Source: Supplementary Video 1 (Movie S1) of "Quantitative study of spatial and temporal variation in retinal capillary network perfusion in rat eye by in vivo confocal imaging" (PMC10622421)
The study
The authors image the retinal vessels of living, anaesthetised (ketamine and medetomidine), ventilated adult male Sprague Dawley rats by fast confocal microscopy, and measure red blood cell speed and number in individual vessels of the superficial and deep retinal layers.

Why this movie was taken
It is a representative recording used to illustrate the speed measurement. The rat breathes room air, with no added challenge. Green is FITC-dextran injected into the blood, filling the plasma and outlining the vessels; red is a small fraction of the rat's own red blood cells, labelled with the dye DiD and re-injected (Cy5 channel). Overlap looks yellow. It is a single optical section (over 30 µm thick), 10x lens, 4.93 µm per original pixel, field about 1.26 mm wide. The series lasts 30 s, taken at 58.25 frames per second and slowed to 15 for viewing; many frames in this file appear to be repeats. Images were denoised and aligned to the first frame. The retinal layer is not stated; no clock or scale bar.

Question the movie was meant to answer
How do labelled red blood cells move through the different vessels in the field, and how does this compare between vessels and over time?

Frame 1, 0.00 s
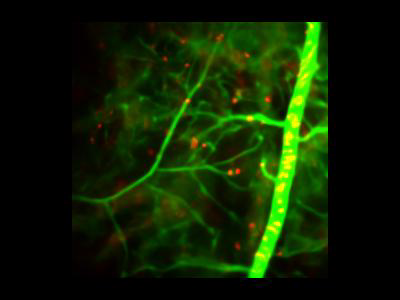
This is the inner retina's blood supply in a living rat: arterioles deliver blood to a capillary mesh that feeds the neurons, and venules drain it back toward the optic disc. FITC-dextran fills the plasma and shows each lumen, while the few DiD-labelled red cells act as tracers, so following them will give the speed and number of cells in each vessel. Flow should normally be fastest in trunk vessels and slow in capillaries, where the total cross-section is larger and cells squeeze through in single file.

With the rat breathing room air, the network is perfused: dextran fills a wide trunk, its side branches, a thinner branching vessel and many fine, partly out-of-focus capillaries. The trunk carries many labelled cells at once, as its large volume would predict, whereas the side branches and thin vessel hold only one or a few. Cells in small vessels appear as compact spots, but many in the trunk are elongated or broken into bars, probably because they move during the scan, or because several overlap. Cells with no clear plasma outline probably lie in dim or out-of-focus capillaries. The trunk's width and joining tributaries suggest a venule and the thin vessel an arteriole, but only flow direction can settle this; a single frame gives no speed.

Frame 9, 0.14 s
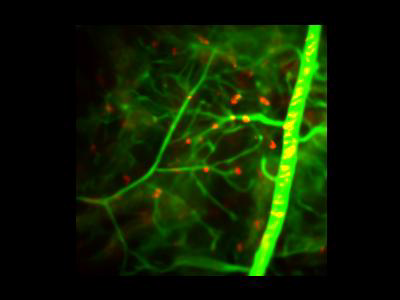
Red cells in the upper side branch drain toward the trunk: one near the middle of the branch moves closer to the junction and is gone within about 0.1 s, while others emerge from the capillary bed and follow it. This inward flow supports reading the trunk as a venule collecting capillary blood. Cells here advance roughly 80–110 µm in 0.05 s, about 2 mm/s. In the hooked tributary, one cell also moves toward the trunk.

Other paths behave differently. One labelled cell stays at the end of the thin vessel's lower branch, and others stay close to a spot above the side branch, perhaps because they lag in capillaries or dive through the section there. Beside the first, another cell steps back from the branch's end toward the thin vessel, slightly off the plasma line. It probably runs in a neighbouring capillary that is out of focus, so it says little against the arteriole guess. In the thin vessel and trunk, cells are replaced too completely to follow one by one, leaving direction there unresolved.

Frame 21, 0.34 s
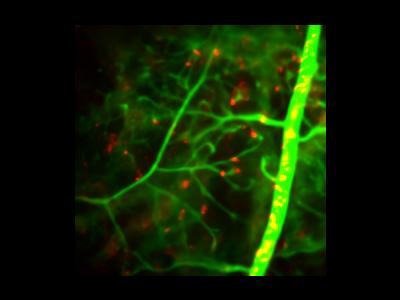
The upper side branch keeps draining capillary blood into the trunk: one labelled red cell leaves a fine feeder, enters the wider branch and nears the junction by 0.34 s, while another ahead of it reaches the trunk. The following cell covers roughly 300 µm in about 0.13 s, again near 2 mm/s if the label times hold, so venous drainage looks steady and the trunk's reading as a venule is strengthened.

In the thin vessel's lower branch, cells now appear in both prongs of its fork. Those in the upper prong can be matched as moving outward, which would fit an arteriole and weakens the earlier hint of inward flow, but inward matches are also possible.

Labelled cells still occupy the lower prong's tip and the spot above the side branch. At the latter, a blurred halo beside a short plasma-filled stub suggests a capillary diving between layers, where vertical travel would look like standing still. Direction in the trunk itself remains unresolved.

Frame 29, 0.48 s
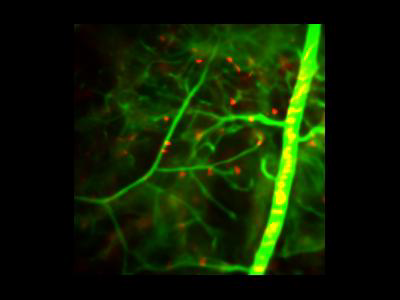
A capillary-feeding branch now shows its direction: a labelled red cell travels outward along the upper prong of the thin vessel's fork in two similar steps, reaching its curled tip, where a blurred halo suggests the capillary changes depth. This is the best evidence yet that the thin vessel is an arteriole and the trunk a venule. Venous drainage continues, as one cell in the upper side branch reaches the trunk and another appears behind it. In the lowest tributary, a cell also appears to advance toward the trunk.

The prong cell covers about 150 µm in 0.12 s, somewhat slower than the upper side branch, as expected where a single-file vessel resists flow. The trunk's direction also emerges: its crowded cells cannot be matched singly, but their pattern as a whole shifts about 400 µm in 0.05 s, near 8 mm/s, running from the lowest tributary past the hooked one and the upper side branch. All three of these vessels feed it, as they should a collecting venule.

Labelled cells still occupy the lower prong's tip and the spot above the side branch, so slow or depth-directed passage remains possible.

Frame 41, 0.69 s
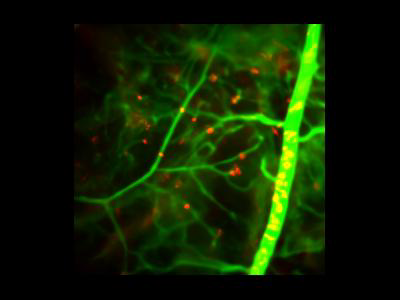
The thin vessel delivers red cells to capillaries and the trunk collects them, as the arteriole–venule reading predicts. A labelled cell can be followed outward from the base of the thin vessel's lower branch, past the fork and into its lower prong, with successive steps shrinking from roughly 220 to 110 to 40 µm per 0.05 s. It probably slows as flow divides into finer, more resistant vessels, or turns into depth.

Drainage shows the reverse: one cell rises from the capillary bed and speeds up as its feeder converges on the upper side branch. Another crosses that feeder and reaches the trunk in nearly even steps, holding about 2 mm/s.

The arteriole stem also shows its direction. Its cells shift together by about 250 µm in 0.05 s, near 5 mm/s, up the stem and past the origin of the lower branch, while the trunk's pattern keeps moving at about 8 mm/s. Trunk vessels thus run several times faster than the branches they supply or drain.

At the lower prong's tip, the arriving cell draws up beside one already there. Both persistent spots remain, so slow passage, successive cells or diving capillaries are still possible.

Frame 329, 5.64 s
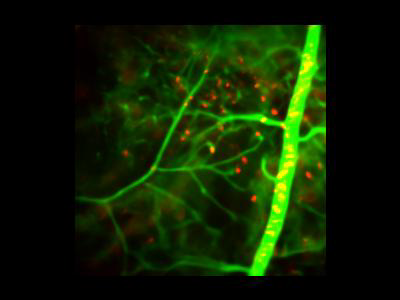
Across these five seconds the network stays in the same working state: the thin vessel still delivers, the upper side branch still drains at roughly 2 mm/s, and no vessel visibly dilates or narrows, as expected without a challenge. A train of labelled cells now runs outward along the upper prong to its curled tip, with further cells appearing just beyond it, strengthening the arteriole reading.

Labelled-cell delivery is uneven, however. A cluster passes in the thin vessel at about 5.2–5.3 s, followed by about twice the usual number of cells in the bed between it and the side branch, probably a chance bunch dispersing through capillaries. In that bed, one labelled cell also stops for about 1.1 s, from 4.5 to 5.6 s, and then goes.

The two persistent spots now part ways. Above the side branch, labelled cells come and go, favouring transit through a winding or diving capillary over a stalled cell. At the lower prong's tip, the signal never breaks and its centre stays within a few micrometres, while other cells bypass it into a finer sister branch and move slower there. A lodged cell is now the best reading.

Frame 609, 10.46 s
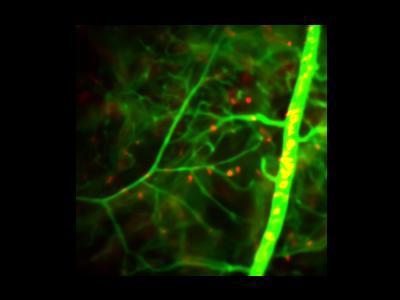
The retina's supply and drainage hold steady, with no visible change in arteriole or venule width, as expected in a rat breathing room air. The dense group of labelled cells seen between the arteriole and side branch at 5.64 s has thinned out, which supports a chance bunch rather than a lasting rise in perfusion.

At the lower prong's tip, the labelled cell has still not moved. Cells keep arriving just behind it at about 1 mm/s, yet they do not pile up: they turn aside at the prong's end into out-of-focus capillaries, one appearing to run back beside the prong, while others enter the finer sister branch. A lodged cell with flow diverted around it is therefore increasingly likely, the block lying just beyond these outlets. A second, shorter stop occurs in a fine capillary near the arteriole's bend, where a labelled cell sits still from 8.4 to 10.3 s and then leaves.

In the side branch, cells recur at its feeder and midway along; successive cells stepping about 190 µm fit this best, near 2 mm/s as before. Drainage thus appears unaffected by any local hold-up, as parallel capillary routes would allow.

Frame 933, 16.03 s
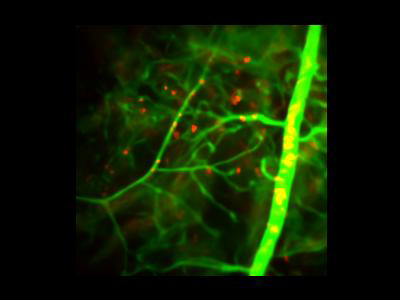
The network is still in its room-air state, with arteriole and venule widths unchanged, while the arteriole briefly carries more labelled red cells. Single cells and pairs give way by 16.03 s to a loose train along its length, and labelled cells again crowd the capillaries nearby. The side branch, too, often carries two labelled cells at once. Since the vessel has not dilated, chance spacing of the sparse tracer cells explains this better than a rise in flow.

Within the arteriole stem, the cells look too alike to match one by one, but their pattern moves away from the lower branch's origin at about 5–6 mm/s. The stem thus carries blood onward past that branch, several times faster than the branches it feeds.

At the lower prong's tip, the labelled cell's position and signal persist through the whole interval. Its signal swells and blurs at about 15.6 s, probably because a passing cell overlaps it or focus shifts, but its centre stays within about 5 µm. Others come and go behind it, so a lodged cell with flow diverted around it remains the best reading. The upper prong and hooked tributary still carry cells.

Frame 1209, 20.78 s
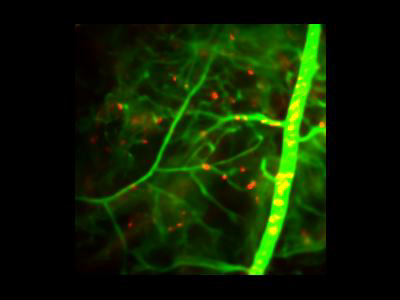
The cell lodged at the lower prong's tip has begun to move. It held its place, drifting only about 10 µm, until about 20.5 s; by 20.78 s it has edged outward by roughly 15–20 µm and dimmed a little, as if leaving the focal plane. Meanwhile several cells in a row turn into the finer sister branch and move on. Pressure behind the cell probably freed it, but nothing here shows what held it.

The rest of the retina's supply and drainage remain steady, with arteriole and venule widths unchanged. A loose train fills the arteriole around 20.4–20.5 s and few cells remain at 20.78 s, variation that random spacing of sparse tracer cells can explain. In the side branch, a closely spaced pair moves about 200 µm toward the venule in 0.09 s, again near 2 mm/s.

Between the upper prong and this branch, two successive cells climb the same faint path at roughly 0.4–0.9 mm/s. Cells repeatedly leave the end of the lower prong along this line, cross the upper prong and reach the side branch's feeder, so it is probably an out-of-focus capillary linking delivery to drainage. It also offers a way round the block.

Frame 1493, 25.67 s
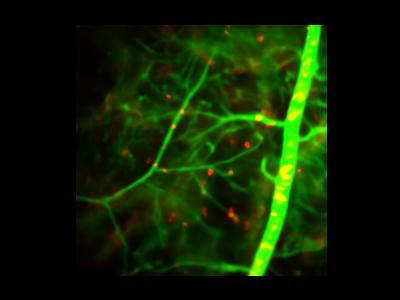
The blocked lower prong reopens. The freed cell creeps outward until about 21.0 s, then speeds up to roughly 0.5 mm/s and runs into the hooked tributary by about 21.3 s. A dim labelled signal near that tributary vanishes at about the same time, perhaps a second cell held in the same channel. At 21.6 s another cell follows the path in about 0.2 s, so the prong now connects arteriole to venule through a short, slightly deeper capillary. No labelled cell could be seen crossing there while the first was lodged, which makes a true stall very likely. In healthy mouse retina such stalls are rare and last seconds to minutes (PMC8842443).

Elsewhere delivery and drainage continue unchanged, with steady vessel widths. Labelled cells crowd the arteriole at 25.3–25.4 s, a short chance cluster. At 25.49 s, cells from both feeders of the side branch converge, then advance roughly 180 µm in 0.09 s, near 2 mm/s. The hooked tributary also passes a cluster toward the venule.

A finer offshoot of the arteriole's lower branch carries a clear share of the cells, including a pair moving outward at over 1 mm/s, much like the upper prong. Beside it, a dim labelled cell stops at about 25.4 s and has not moved by 25.67 s.

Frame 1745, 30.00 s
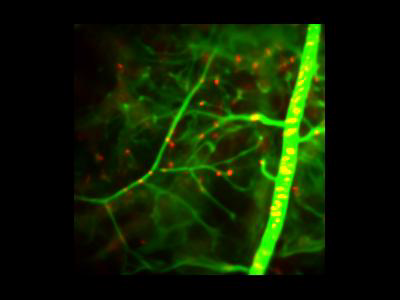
The retina ends the recording as it began, with arteriole and venule unchanged in width and flow set by vessel type. One labelled red cell can be followed along the upper prong in steps of roughly 125–150 µm per 0.09 s, about 1.5 mm/s. It crosses the curled tip without stopping, loops back through a capillary out of focus at about 1 mm/s and reaches the hooked tributary, passing from arteriole fork to venous side in about half a second. Many earlier cells took this loop, while others went from the curl to the venous end of the side branch.

Above the side branch, cells arrive at the persistent spot, slow briefly and leave. Some then probably pass along a capillary beside the branch and join it near the venule. Cells from its other feeders converge and drain at roughly 1–2 mm/s.

The lower prong's tip stays open: a few cells cross it at about 27.9 and 28.8 s, and near the end a succession of cells reaches the prong's end without any one holding there. The offshoot behaves differently. A labelled cell stops at its small bulge at 29.05 s and stays to the end, next to the dim cell stopped since 25.4 s. These look like new stalls, though the recording ends too soon to know how long they last.

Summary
The arteriole delivers red cells into capillaries, which drain through side branches into the wide trunk, a venule. The trunk flows from its lowest tributary past the hooked one and the upper side branch. Arteriole and venule widths stayed constant over 30 s, as expected in room air. Labelled cells formed short clusters, for example near 5.2, 16 and 25.3 s, but their numbers in the arteriole varied no more than chance spacing predicts.

The clearest change was in the lower prong of the arteriole's fork. A labelled cell sat at its tip from the start to about 20.5 s, drifting only about 10 µm. It then crept outward, sped up and entered the hooked tributary by about 21.3 s; another cell followed at 21.6 s. During the stall, cells reaching the prong's end left through neighbouring capillaries, so nearby delivery continued.

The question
Largely answered. Speed follows vessel type. The venule moved at about 8 mm/s in its centre and 4 mm/s at its edges, the profile expected across a wide vessel. The arteriole ran at about 7 mm/s before its lower branch and 4.5 mm/s beyond it. Tributaries drained at about 2.2 (lowest), 1.9 (upper side branch) and 1.3 mm/s (hooked). The upper prong and offshoot carried cells at about 1.5 mm/s and the sister branch at 1.1, while capillaries out of focus reached only 0.4–1 mm/s. Over time the main routes held steady, with the side branch near 1.7–2.0 mm/s throughout, whereas single capillaries stopped and restarted. Values assume the stated frame rate; sampled steps were even, with no repeated images among them.

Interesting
First, a capillary stall of at least 20.5 s resolved without an added challenge. I am confident of the stall and its release, but not of the cause: a red cell caught at a narrowing or behind an unlabelled white cell, or a labelled white cell, would look alike. In healthy mouse retina, stalls are rare, last seconds to minutes and were always seen to reperfuse (PMC8842443). Leukocyte and pericyte markers with longer recordings would test the cause.

Second, shorter stops occurred elsewhere: about 1.1 s in the bed between arteriole and side branch (from 4.5 s), 1.9 s near the arteriole's bend (from 8.4 s), and two at the offshoot that lasted from 25.4 and 29.05 s to the end. Only labelled cells reveal them, so more may be hidden. Confidence is good that these cells stopped, lower that whole capillaries did.

Third, cells at the upper prong's curled tip do not linger. They pass on through slightly deeper capillaries, either looping back to the hooked tributary or reaching the side branch near the venule, in about half a second from fork to venous side. Cells leaving the lower prong's end reach the side branch's feeder more slowly. These short links show several parallel routes around a blocked capillary; a z-stack would confirm their depth.

